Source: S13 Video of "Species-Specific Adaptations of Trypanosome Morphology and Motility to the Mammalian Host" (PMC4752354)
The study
The authors film four livestock-infecting African trypanosome species (T. vivax, T. brucei, T. evansi, T. congolense) in blood, and compare their swimming, flagellar beating and cell shape by high-speed microscopy.

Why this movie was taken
It is one of a set of single-cell recordings used for beat-by-beat analysis. It shows T. congolense strain IL 1180 from an infected mouse, in a fresh, undiluted wet film of mouse blood. Single panel, unstained transmitted light, no fluorescence, 60x or 100x objective. Recorded at 500 frames per second (2 ms per frame); playback speed is not stated, and the file contains repeated frames. The white lines are drawn by the authors: each marks the position of the cell's posterior end at the start of a successive flagellar beat, and they are already present in the first frame. The flagellum is attached along the cell body. No clock or scale bar is visible in the two frames checked.

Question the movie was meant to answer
How does this cell move from one flagellar beat to the next, in what direction and how fast, and how does this relate to its flagellar beating?

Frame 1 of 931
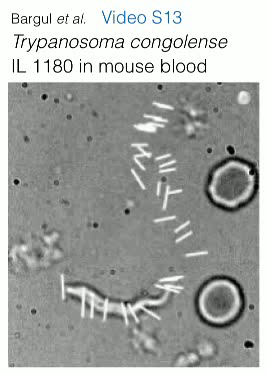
The cell is a bloodstream-form *Trypanosoma congolense*, swimming in host plasma with a single flagellum attached along its body. In trypanosomes generally, dynein drives sliding of the axoneme's microtubules, and the stiff paraflagellar rod runs alongside. Attachment passes each bend to the microtubule-corseted, flexible body, so cell and flagellum deform together. Waves usually start at the anterior flagellar tip and run backward, pulling the cell tip-first; waves from the base can reorient or reverse it (in *T. brucei*, PMC3499580). At this scale viscosity dominates, so the cell cannot coast, and each beat must produce its own displacement.

The parasite is now extended in a shallow S-curve, its thick posterior at the first authors' mark and its thinner anterior bent near a red cell. It is nearly three red-cell diameters long, roughly 16–19 µm if those are about 6 µm. One frame cannot show wave direction. The pre-drawn marks run along the body, past its anterior end and then turn away, so they imply anterior-first travel if the sequence starts at the posterior. Uneven spacing, with some marks nearly overlapping, suggests that beats differ in net advance. The coming frames test whether bends travel tip-to-base, how far each beat carries the posterior, and whether the open plasma, with few red cells to push against, still permits sustained progress.

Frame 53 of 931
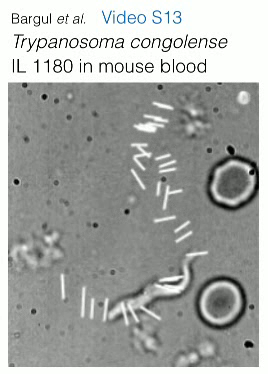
The trypanosome is swimming anterior-first, confirming the direction the marks suggested. Its posterior has passed the second and third marks and reached about the fourth, so roughly three beats carried it about a third of a body length. Advance is uneven: the first interval is about twice the second, and the posterior slows before its final step, as expected where drag stops motion as soon as thrust falls.

The thin anterior tip swings widest. About three quarters of the way through it strikes the neighbouring red cell and briefly dents it, then flicks back into open plasma while the red cell regains its round outline. The flagellum therefore delivers enough force to deform a soft red cell. The thicker body bends less and trails along a similar curve, so the leading flagellum is probably steering. Most of the progress came before this contact, so pushing against the red cell is not needed for it.

Early in the interval, bends shift from the front toward the rear of the body, as tip-to-base waves do. Later the faint tip cannot be followed continuously. Repeated frames prevent a reliable speed.

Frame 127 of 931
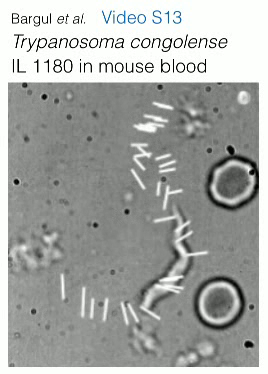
The trypanosome is steering into a turn past the red cell while still swimming anterior-first. Its tip first hooks sharply away from that cell, then probes forward into open plasma, and the thick body swings in behind it. By the authors' marks, about three more beats carry the posterior from the fourth mark to the seventh, roughly a third of a body length.

The hook formed by the thin anterior passes continuously into the thicker rear half while staying almost fixed in the plasma, so bends travel from tip toward base and the flexible body is drawn through the curve they set. Midway, this travel nearly stops: the bends stand along the cell, and the posterior stalls with them. When a new bend leaves the tip and the standing ones move rearward again, the posterior steps forward. Thrust here follows the travelling of the bends, not their mere presence, as expected for a swimmer that cannot coast.

A gap to the red cell remains visible, so the turn needs no obvious push-off, although flow resistance near that cell could contribute.

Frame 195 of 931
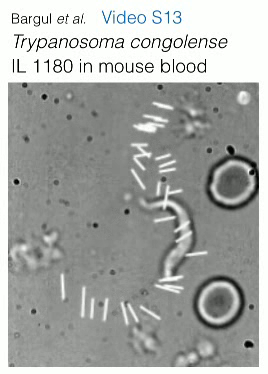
The trypanosome continues anterior-first, but its beats shift from carrying it forward to mainly reshaping its front. The posterior goes from the seventh mark to just past the tenth, roughly a third of a body length, and most of that comes before the eighth. The next marks nearly overlap, and the posterior then creeps while the thin anterior swings almost sideways into open plasma and curls at its tip.

During the faster phase, the main bend stays nearly fixed in the plasma while the body threads forward through it, so the bend passes backward along the cell with little slip: a tip-to-base wave. During the slow phase, bends still leave the tip one after another and still run rearward; no reverse wave appears. They now slide backward through the plasma, giving little advance, while the rear half keeps its curve. The swimming therefore stalls without the flagellum stopping or reversing. Probably thrust from the front, now turned across the body axis, is spent sideways rather than pulling the thick posterior. The tip's new heading may be only a probe, since later marks continue mostly along the original course.

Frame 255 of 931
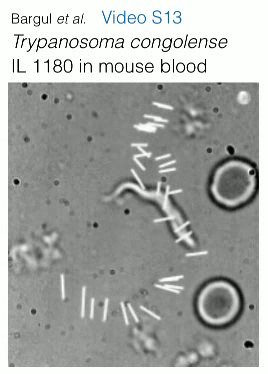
The trypanosome leaves its stall and makes a strong forward step. At first its thick rear hardly advances while the thin front switches between extended and hooked shapes. The posterior then swings sideways, loses its rear curve and is drawn forward, crossing the eleventh and twelfth marks. Most of this shift, about a third of a body length, comes in the second half of the interval. Part of it is the swing, so the wide mark spacing overstates forward gain.

The beat itself does not pause: a new bend leaves the tip about every 24 movie frames, and each can be followed into the rear half, so bends are not simply fading in the front. The step comes when the long-held rear curve finally passes back and flattens, letting the thick posterior fall into line behind the redirected front. Beat rate and net advance are thus loosely coupled. The waves run tip-to-base and slip backward through the plasma by nearly half of their travel along the body. The leading end now reaches further into open plasma, away from both red cells, so this step needs no contact with them.

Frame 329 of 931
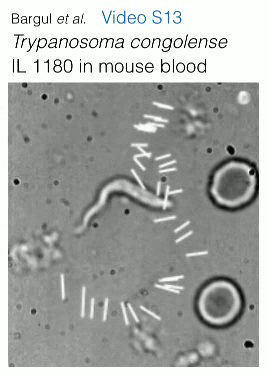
The trypanosome now swims anterior-first with sustained progress, without the long stalls seen earlier. About three beats carry the posterior from just past the twelfth mark to about the fifteenth, a bit over a third of a body length, and the tip pushes a similar distance into open plasma. Some posterior displacement is again sideways, because the rear swings into line with the bent front.

Bends follow one another in an unbroken series from the tip through mid-body into the rear, so these are tip-to-base waves. Each drifts backward through the plasma by about a fifth to a quarter of a body length while it travels a half to two thirds of the body. The cell therefore gains only about half of each wave's travel; the advance is steady because waves pass regularly through the whole body, not because slip is small. The thin front alternates between a single arc and a double bend as each new wave enters.

The new heading was not merely a probe, as I suggested at frame 195: the body has followed it. Yet the remaining marks lead away from the current tip direction, so a further reorientation or a spell of backward movement probably lies ahead.

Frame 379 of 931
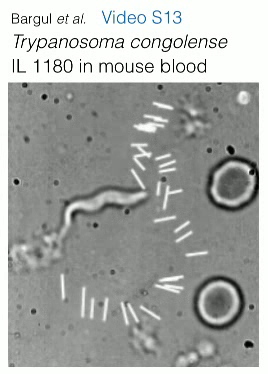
The trypanosome keeps swimming anterior-first until its leading tip stops at the edge of a granular clump, probably aggregated platelets. The tip reaches the clump about midway and gains no more ground, while the posterior continues past the fifteenth mark and the next one, moving about a fifth of a body length overall. The distance between the ends shortens as the thin front folds into a sharper bend. The tip may be mechanically blocked or briefly attached; *T. congolense* can adhere to endothelial cells through its flagellum (PMC6759355), but overlap in different focal planes is also possible.

In the first part, bends still run from tip toward base, and the old mid-body bend flattens as it reaches the thick posterior. Soon after the tip reaches the clump, the sharp anterior bend and the opposite one behind it stop travelling and stand along the cell, and the posterior slows with them. The halt of the tip is thus accompanied by a pause in wave travel. Extra load at the tip could cause it, but a similar standing phase occurred earlier in open plasma, so this pause alone does not prove a response to contact.

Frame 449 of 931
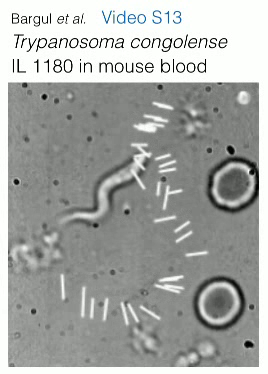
The trypanosome has reversed: its posterior swings away from the clump and then leads, while the anterior tip is pulled free. For about the first half of the interval the bends stand almost still along the cell and the rear only edges along and sideways. The thick rear then sweeps sideways and backward, shifting about a third of a body length in all, past roughly three marks. The tip stays at the clump for most of this, so the cell first pivots about its front. The anterior straightens just before a clear gap opens, consistent with a brief adhesion or obstruction.

In the second half the bends move again, but now toward the tip, while the tip still lies at the clump. A sharp bend passes from just behind mid-body toward the front as the body backs around it. This is a base-to-tip wave, so the beat reverses before the tip comes away, and the reversed beat probably pulls it free. *T. brucei* also switches to base-to-tip beating and backs out when trapped, but without obstacles it reverses at random (PMC3499580). Contact with the clump may therefore have favoured the switch, but timing alone cannot show that. The turn in the marks now looks like backing away, rather than a forward U-turn.

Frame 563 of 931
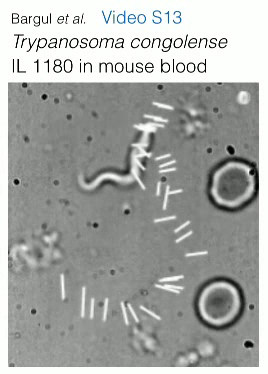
The trypanosome completes a backward step, then its posterior stalls in open plasma while the front keeps beating. At first two body bends hold nearly still in the plasma as the anterior is drawn around them. The left-behind tip curls almost into a ring, and the posterior then steps backward, bringing the total to about a fifth of a body length and leaving a wide gap to the clump. The bends pass out toward the tip, so base-to-tip waves continue without any contact with the clump.

The posterior then barely moves within a cluster of nearly overlapping marks, although about two more beats follow. A strong bend persists in the rear half while the thin tip swings up, down and up again. Each of these bends arises near mid-body and still runs out toward the tip, so forward-driving waves have not returned. They slip through the plasma for about two thirds of their travel, and the thick rear does not take part. Probably waves confined to the thin front drive too little fluid to push the bulky posterior. They come about 30 movie frames apart, slower than the forward beats, as in *T. brucei*, where base-to-tip beats are slower than tip-to-base ones (PMC3499580).

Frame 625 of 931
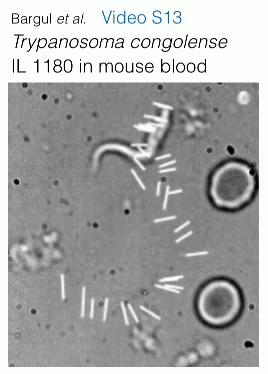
The trypanosome resumes backing, posterior first, rather than returning to forward swimming. For about the first third of the interval its thick rear barely moves while the thin front flicks between arched and upturned shapes. The posterior then slides into open plasma by about a fifth of a body length, leaving the cluster of overlapping marks and reaching the farthest one, with the front drawn along behind.

The rear moves once the strong bend that had stood there starts to travel: it passes from mid-body out to the tip as the body backs around it, so the stretch beyond it shortens. An opposite bend follows it from the rear half into the front, with another behind it. These are base-to-tip waves, probably initiated near the flagellar base toward the posterior. Their rear portion now travels much faster than during the stall, which suggests that backing resumes because waves again run through the thick part of the body, not because the front beats harder. Backing continues well away from the original clump, so the cell does not need contact to sustain it.

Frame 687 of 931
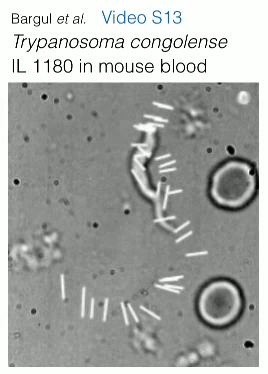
The trypanosome switches back from posterior-first to anterior-first swimming by looping its flexible front. While the thick rear holds at the farthest mark, the thin tip hooks, curls into an almost closed ring, then swings out on the opposite side of the body. The posterior now retreats into the cluster of marks, about a fifth of a body length, as the tip extends into open plasma. Most of that tip gain is unfolding.

The last base-to-tip bend runs out at the tip; a very strong bend of the same sense then deepens there and travels back down the body. That single tip-to-base wave makes the loop, turns the front around and marks the reversal of the beat. As the cell unfolds, new, shallower bends leave the tip in quick succession, about every 15 movie frames, and run rearward. Forward-driving waves have therefore returned. They slip through the plasma, and late in the interval the posterior is again nearly still while the front beats fast.

The rear lay near another granular clump without clear contact, so a spontaneous switch is plausible. The posterior recrosses the crowded marks, so these combine an outward and a return visit.

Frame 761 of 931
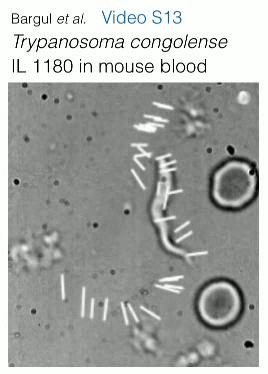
The trypanosome sustains its return to anterior-first swimming, which makes the looping turn a lasting switch rather than a brief flick. Its tip extends into open plasma first, while the posterior hardly leaves the cluster of marks. The rear is then drawn forward and finally swings sideways onto a neighbouring mark, a total shift of roughly a quarter of a body length. The tip nearly holds its place during that last swing, so much of this final displacement is realignment rather than forward gain.

Tip-to-base bends keep following one another quickly, but they are shallow, and at first they pass through the front while the rear bend stays put; the posterior moves once that rear bend flattens and leaves the body almost straight. The stiffer rear thus responds late to waves made in front. Toward the end the thin front hooks and a deeper curve appears in mid-body, and the bends then slow until they almost stand along the cell. The body touches neither red cell nor clump, so plasma drag alone can support this advance. Outward and return marks may mix here, so they do not give a clean beat count.

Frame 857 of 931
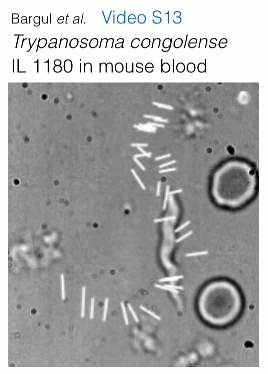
The trypanosome pauses and then resumes anterior-first swimming. For roughly the first quarter of the interval its posterior barely advances, because the bends stand almost still along the cell while the tip only flexes. The bends then begin to travel rearward again, and the posterior moves in small, steady steps past closely spaced marks and on to a more distant one, about a third of a body length in all. The tip gains unevenly: it swings from side to side at nearly the same reach, then extends alongside the lower red cell late in the interval. Part of that jump is straightening, or the tip returning to focus.

Once moving, the mid-body bend shifts into the thick rear as opposite bends follow it from the front, a clear tip-to-base series. Each bend slips back through the plasma by only about a third of its travel, less than on most of the outward run, which probably explains the steady gain. The pause happens in open plasma with no contact, so standing bends do not require an obstacle. A gap to the red cell remains, so no push-off is evident.

The parasite is now recrossing plasma it used before the reversal, so many beats are adding path length but little net displacement.

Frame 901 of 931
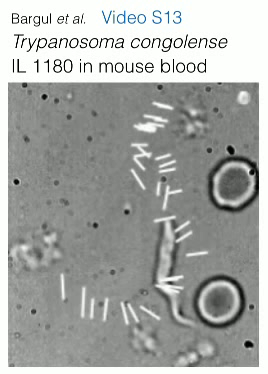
The trypanosome makes one more anterior-first step and steers its tip around the lower red cell. The posterior advances by roughly a fifth of a body length, to the next single mark, and slows as it nears it. Meanwhile the thin front straightens beside the red cell and its tip brushes the edge, then hooks beneath it. The red cell shifts by only about 3% of its width, with no dent, and the advance began before this approach, so it needs no push-off.

The rear straightens as a sharp anterior bend stays almost fixed in the plasma. The posterior draws closer to that bend, so it passes rearward along the cell while an opposite bend forms ahead: tip-to-base waves still drive the cell.

The cell then looks identical through the last third of the interval, because the recording has ended on a held image; this is not flagellar arrest. The posterior ends only about one body length from the first mark: switching direction turned many beats into local exploration rather than long-range travel.

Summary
The *T. congolense* cell swims by bending its attached flagellum and flexible body together. In viscous plasma it cannot coast, so its displacement depends on each beat. From frame 1 to about 361 it travels anterior-first on tip-to-base waves, its thin front steering past a red cell, which the tip briefly dents (frames 39–43), and its thick posterior following in uneven steps, with stalls around frames 95–115 and 185–215. The bends slip back through the plasma as the body threads through them, often by a third to a half of their travel.

Around frames 353–361 its tip reaches a granular clump, probably platelets, and the bends stand nearly still until about 413. They then run toward the tip, and by frame 449 the posterior leads and the tip has come free. The cell backs on base-to-tip waves until about frame 627, with a long pause (519–575). At about 633 a strong bend starts at the tip, loops the front over and restores tip-to-base waves. The cell then swims anterior-first, with pauses near 675–713 and 760–780, until the recording stops at about 887, partly recrossing its path. Its posterior covers roughly four body lengths but ends only about one from its start.

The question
Largely answered, except for speed. The cell swims anterior-first (frames 1–361), posterior-first (about 415–627), then anterior-first again (from about 650). Advance per beat varies from almost nothing to about a quarter of a body length. Smoother stretches average about 0.1–0.15, or roughly 2–2.5 µm if the red cells are 6 µm wide, but sideways swings inflate this.

The link to beating is direct: individual bends can be followed along the body, rearward during forward swimming and tipward during backing. Beats come about every 24 movie frames on the outward run, 30 while backing and 15 just after the return. Speed per second and frequency in hertz cannot be given, because repeated frames and unknown playback obscure real time. Outward and return marks overlap, so they do not give a clean beat count.

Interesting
1. The reversal follows the tip's arrest at the clump: waves first stand still, then run base-to-tip before the tip is free. Contact might favour this, through mechanical load or brief flagellar adhesion; *T. brucei* reverses when trapped, but also at random (PMC3499580). Confidence is low: this is one event, the focal planes may differ, and the later switch back had no clear contact. Test: count reversals with and without controlled tip contact, using beads or micropillars.

2. The posterior stalls in two ways. In one, bends stand still along the cell (about 95–115, 365–413 and 750–800); in the other, bends keep running through the thin front but the rear bend stays put (185–215, 515–575, 675–713). I am fairly sure of the pattern, unsure of the cause; the stiffer, thicker rear may resist passage of the wave. Test: track curvature along cells with a labelled flagellum in the original 500 frames-per-second recording, and compare cells of different stiffness or width.

3. The cell advances mostly without touching red cells, yet its tip can dent one. The dent came after most of that step, so push-off is not required, though contact could still help. Confidence is moderate, because coverslip surfaces and out-of-plane motion are unseen. Test: measure slip of the bends in chambers of different depth, viscosity and red-cell density.

